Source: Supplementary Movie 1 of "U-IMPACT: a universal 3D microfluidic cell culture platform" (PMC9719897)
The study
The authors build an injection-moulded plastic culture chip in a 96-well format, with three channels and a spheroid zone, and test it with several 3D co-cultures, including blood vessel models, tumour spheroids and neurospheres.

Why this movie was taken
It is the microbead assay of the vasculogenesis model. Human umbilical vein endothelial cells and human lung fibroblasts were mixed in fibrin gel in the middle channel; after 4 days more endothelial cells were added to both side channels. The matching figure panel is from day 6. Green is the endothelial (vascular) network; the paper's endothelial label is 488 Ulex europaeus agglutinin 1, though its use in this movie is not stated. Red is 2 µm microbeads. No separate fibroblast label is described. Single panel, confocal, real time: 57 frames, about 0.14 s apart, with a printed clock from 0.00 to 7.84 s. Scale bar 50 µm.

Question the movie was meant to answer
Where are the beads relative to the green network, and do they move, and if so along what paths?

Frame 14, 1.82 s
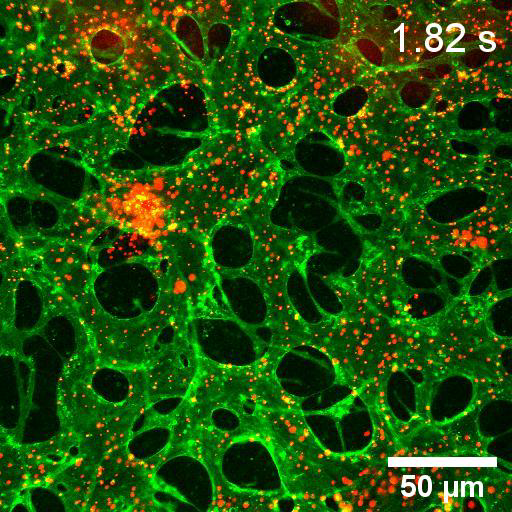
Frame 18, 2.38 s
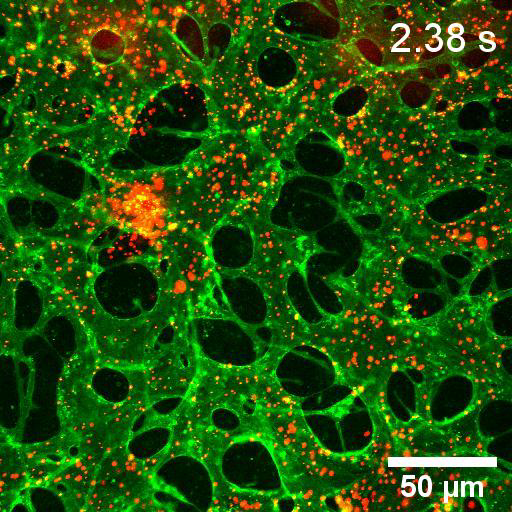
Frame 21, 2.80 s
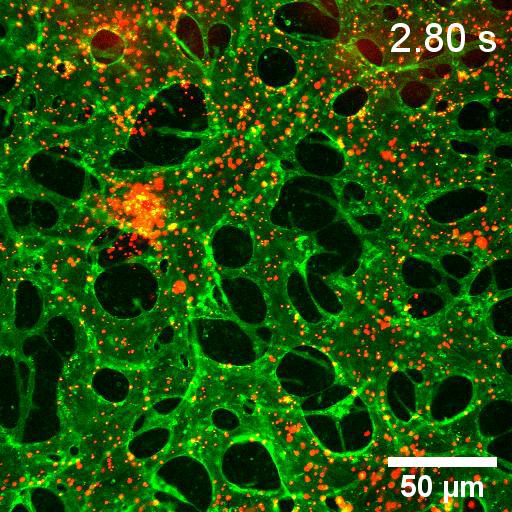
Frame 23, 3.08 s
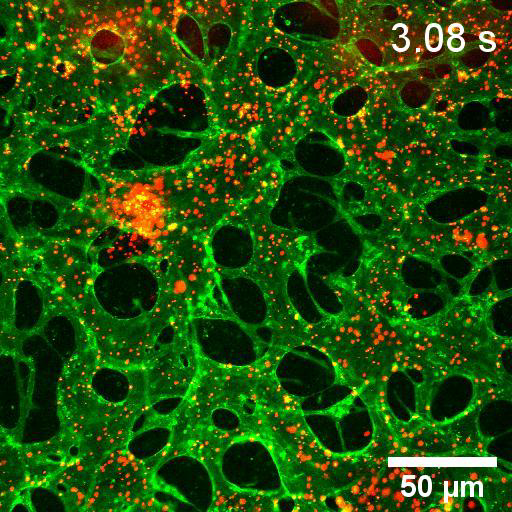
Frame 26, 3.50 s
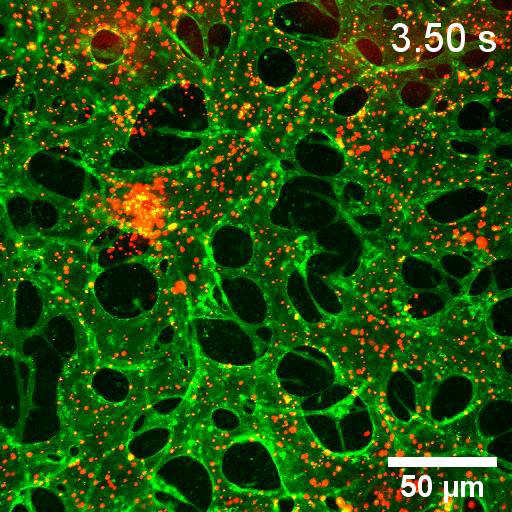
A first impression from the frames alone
A bead slides, slows and stops on the vessel wall within about 2 s, and carries endothelial signal before it stops. Seen: one bead that also carries signal in the endothelial channel slides away from the aggregate, slows from about 1.7 s, stops on the border by 3.50 s and stays to the end, while later beads crowd past it. Known: slowing before firm arrest is typical of repeated wall contact and binding. Inferred: because the endothelial signal was there before arrest, the bead may have picked up lectin, membrane or glycoprotein debris that makes it sticky. A slow-flow pocket or local narrowing could stop it equally well.

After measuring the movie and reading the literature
Green-tinged particle leaves bead clump, stops at wall
In a lab-grown vessel network, one particle showing both bead and vessel colour slides from the edge of a bead clump along a vessel wall and stops, but most stopping beads lack that colour and beads that leave the wall have more of it, so colour does not show why it stopped.

The tests that could settle why this particle stopped (z-stack, change of flow, coated beads) cannot be run: there is one movie. What follows is one securely tracked event and counts around it.

The event is real. The particle is at the rim of the bead aggregate in frames 1-2, leaves at frame 3, slides at 8-20 µm/s within 0-2.9 µm of the green wall, brakes from frame 14 and is at rest from about frame 27 to 57. The first reader caught the end of this path; its origin at the aggregate was missed. The image does not drift, and a lane 15-20 px away keeps 37-43 µm/s through four epochs, so the general flow did not stop. The speed of the wall layer could not be measured.

The green is real within the limits of compressed, saturated video, and it precedes arrest. Mean excess is 78 grey levels, against a median of 22 for moving beads of matched red; 27 of 1,257 detections reach 66. Passing beads near its path are not green-rich: 0 of 27 detections. The aggregate it left has green patches only loosely tied to red, so attached endothelial debris is plausible, as is a doublet. The live label is unstated and the paper's lectin is described for fixed samples.

Does green cause the stop? The movie gives mixed counts. For it: arrested beads are greener than slow movers, 6 of 57 versus 6 of 311 above a score of 3. Against it: 51 of 57 arrests are not green-rich, and beads leaving their place are greener still, 9 of 27. A bead without green parked on the same wall for 1.3 s and left, and a green-rich crawler was still moving when lost. Green therefore seems to accompany being stationary or having been so, perhaps through residue or simply because still beads are imaged better. It is not needed for stopping and does not secure it. A modest increase in stickiness is not excluded.

My reading (about 55%) is a particle shed from a clump, travelling near the wall and halted by ordinary weak adhesion in slow flow. A bond-free pocket (20%) and a sticky coat (20%) remain.

The paper reports only lumen perfusion; Fig. 5b is the same field in green and Fig. 1c adds no beads. The nearest paper opened, PMC8861308, uses the same assay and notes bead aggregates; arrest at low shear and branch points is known (PMC7928530). What is new is a single filmed case, of modest interest.

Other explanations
(1) Sticky coat of lectin, membrane or glycoprotein debris: about 20%. For: green precedes arrest; arrests are greener than movers (6/57 vs 6/311); 0 of 27 passing detections near the path are green-rich. Against: 51 of 57 arrests are not green-rich; 9 of 27 departing beads are, so green does not hold beads; a green-rich crawler did not stop in its track.
(2) Hydrodynamic or geometric pocket with no bond: about 20%. For: smooth braking over about 2 s, residual creep, somewhat large particle. Against: it stays 30 frames. Wall-layer speed and depth unmeasured, so not excluded.
(3) Cell fragment or cell-borne bead: about 4%. Two colours and size allow it; not separable.
(4) Artefact: about 1%. Drift, global flow stop and plain bleed-through are disfavoured; saturated red and lossy video limit the colour test.

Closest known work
Nearest opened: PMC8861308 (passages): 2 µm carboxylate beads driven by hydrostatic head through self-assembled HUVEC networks, with water used to avoid bead aggregates. Same assay and aggregation problem; frames 10 s apart, no single-bead arrest in the passages read.
PMC7928530 (opened, passages): simulated tumour cells adhere more at bifurcations and low shear. Same slow-flow principle; specific bonds and red cells differ.
PMC8059934 (opened, passages): antibody-coated particles adhering to HUVEC in flow; targeted, flat chamber.
PMC7671188 (opened, passages): HUVECs engulf 15 µm polystyrene microspheres, assayed at 4 and 24 h; much slower.
PMC11894259 (not opened; search summary): fibronectin-coated microspheres on integrin under shear.
Left as new: one directly filmed release, wall slide and stop of a two-colour particle. No match in 8 searches.

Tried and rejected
Drift, repeated frames and a global flow stop: rejected. Bleed-through alone: disfavoured by the red-matched comparison. Wall-layer fluid speed: PIV inconsistent at y 280-330 and pair displacements inconclusive. First script failed on an import; first green-mover search gave no output; its rerun joined false links and was truncated, used only as a pointer. A second yellow particle in the upper vessel: track jumps between neighbours, not counted as a repeat. Crawler at (275,392) merges with a stationary cluster, not counted. The greenest arrest, (403,256), abuts an already stationary yellow object, weak evidence. My first version gave the green/red medians only (0.125 arrests, 0.085 movers); the per-event scores in checks show the enrichment those medians hid. Crawler linking captures slow movers only. Events are not independent beads in every case (clumps), so p values are indicative and many comparisons were made.

